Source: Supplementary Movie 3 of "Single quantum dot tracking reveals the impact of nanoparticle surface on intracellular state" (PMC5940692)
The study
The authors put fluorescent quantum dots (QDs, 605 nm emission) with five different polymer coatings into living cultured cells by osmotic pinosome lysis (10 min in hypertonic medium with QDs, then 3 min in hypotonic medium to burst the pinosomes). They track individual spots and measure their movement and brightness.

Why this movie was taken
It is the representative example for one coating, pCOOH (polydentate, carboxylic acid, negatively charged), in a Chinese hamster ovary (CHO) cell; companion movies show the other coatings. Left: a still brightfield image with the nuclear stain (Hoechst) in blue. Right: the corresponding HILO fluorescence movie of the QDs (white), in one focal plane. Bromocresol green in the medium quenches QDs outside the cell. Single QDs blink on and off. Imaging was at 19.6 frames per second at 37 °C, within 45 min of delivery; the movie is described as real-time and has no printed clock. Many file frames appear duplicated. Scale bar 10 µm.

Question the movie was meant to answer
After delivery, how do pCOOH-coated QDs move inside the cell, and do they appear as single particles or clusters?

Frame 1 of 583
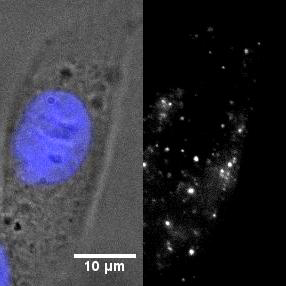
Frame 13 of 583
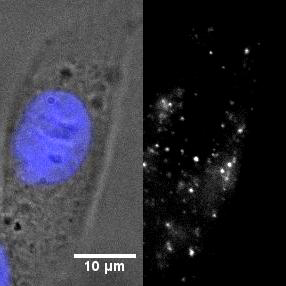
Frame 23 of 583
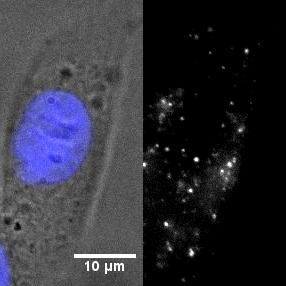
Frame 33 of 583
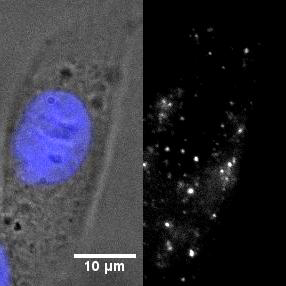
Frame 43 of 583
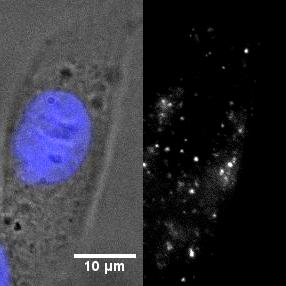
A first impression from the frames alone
Repeated flares at one site could be capture and release of freely diffusing QDs, not only blinking. Seen: the site is lit in frames 1, 23, 33, 167, 250, 283, 329-350, 431-449, 483, 516 and 549, and is haze between, with no track in or out. The lit centres differ by up to about 0.4 µm. Established knowledge: single QDs blink, but an unbound QD moving at several µm²/s would smear away at this frame rate, so binding and release would also appear as a spot switching on and off in place. Inference: the haze could be a mobile pool visiting a binding site, an explanation the notes never considered. If so, some apparent blinking across the cell reports exchange between bound and free QDs, and the immobile fraction is dynamic.

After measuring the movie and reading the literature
Flashing spot looks like blinking, not exchange
A spot in the lower cytoplasm of one cell lights up 25 times in about 30 seconds, keeps its place through its dark gaps, and sheds no clear cloud of light when it goes dark (1 of 12 offsets), so it is best read as blinking of a held quantum dot or small cluster, although the decisive fixed-cell test is not available.

The first reader saw a spot in the lower cytoplasm of a CHO cell flare repeatedly and asked whether freely diffusing quantum dots were being caught and released there. The flares are real: 25 lit episodes, on for 28% of about 30 s. This is one site in one cell.

What cannot be tested comes first. Fixed cells, dots on glass, a dose series and millisecond imaging would settle the question, and none is in these files.

The reader's clue was that the lit centre shifts by about 0.4 µm. It does, but the spot wanders just as far while lit as across its dark gaps. Across 24 gaps it reappears on average 1.01 px from where it vanished, against 1.75 px when episodes are shuffled, and none of 5000 shuffles was as small. One wandering object does this; dots landing independently over an extended patch would not.

A point-like trap on a moving carrier would pass that test, so I looked for the light a departing dot should spread around it. The surrounding ring brightened beyond quiet-frame noise at 1 of 12 offsets. Simulated releases placed in the same frames were detected 83-87% of the time for diffusion of 5-10 µm²/s, though only 43% at 50. Before onset, 0 of 12 showed a cloud, where 70-73% were expected. Slow departures would have left the spot visibly lit. Clipped dark pixels may make this test look more sensitive than it is; the haze side alone detects only 28-50% and gave 2 of 12. A minority of true releases therefore remains possible.

Some measurements speak against a simple single blinking dot. Nine of 12 offsets fade over three or more frames, brightness varies and falls, and a dim residual follows the bright spot through many dark frames. A small cluster, grey states, or some movement in depth would explain these.

Switching in place also occurs at 46 other spots in this cell and in all four companion movies opened, with the position test passing at 103 of 161 spots. Duration exponents near 1.4-1.5 lie within the range reviewed for blinking emitters. The release test was not run at those spots.

The paper states that its dots blink and plots an example. Another study finds fast cytoplasmic dots that slow imaging misses, but also less blinking in cytoplasm, so the reader's premise was reasonable. The pixels favour ordinary blinking of something retained. How many dots it contains, and what holds them, is untested.

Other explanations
1. Capture and release of free QDs as the main cause: about 5%. For: haze fluctuates on sub-second scales; a fast QD pool exists elsewhere. Against: position memory; 1 of 12 offsets and 0 of 12 onsets with a cloud where 70-87% were expected at D=5-10. A point trap on a moving carrier passes the position test, so only the cloud test counts against it; very fast release (D near 50) is poorly tested (28-43% sensitivity). A minority of real releases is not excluded.
2. Small cluster or vesicle with one dominant blinker: included in the best explanation, about half of it. For: residual follows the bright spot (0.79 px within 5 frames, null 1.85), gradual offsets and varied brightness. Against: two main fitted levels.
3. Movement in and out of focus: about 7%. For: gradual offsets, fitted width narrowing from about 1.9 to 1.25 px. Against: no widened halo at offset; five reference spots keep nearly constant width, so the whole plane did not shift. Local z motion remains possible.
4. Codec, drift or repeated frames: under 1%.

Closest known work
PMC5940692 (source; opened in part): same QDs, blinking stated and plotted; capture and release not tested.
PMC3497283 (opened, passages): review of QD blinking with power-law on/off times, exponents 1-2; not in cells. Nearest for the mechanism.
PMC5364406 (opened, passages): cytoplasmic QDs with fast (10.1 µm²/s) and slow (0.06 µm²/s) fractions, the fast one missed at slow acquisition. Supports the reader's premise. It reports suppressed blinking in cytoplasm, which goes against my reading in general, though with other QDs and delivery.
PMC7326962 (opened, passages): viral nucleocapsids wander in traps and hop; similar confinement, no dark gaps.
Left as new: only the test at this one site, a negative result for exchange.

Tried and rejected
My first claim that switching takes 1-2 frames: wrong for most events (9 of 12 offsets have 3 or more intermediate frames).
Haze-side ring as a per-event detector: low power (28-50%), kept only as an average.
Off time against haze as an internal dose test: haze falls to about 40% while on fraction goes 0.25 to 0.31 and mean off time 32 to 12 frames; only 6 and 19 gaps, confounded by bleaching, so not used as evidence.
Haze autocorrelation 0.30-0.35 at one frame: cannot separate motion from blinking.
Integrated brightness as an identity test: saturation and local haze.
Automated screen of other spots: loose thresholds; in Movie 5 several are probably passing particles (9 of 19 pass).

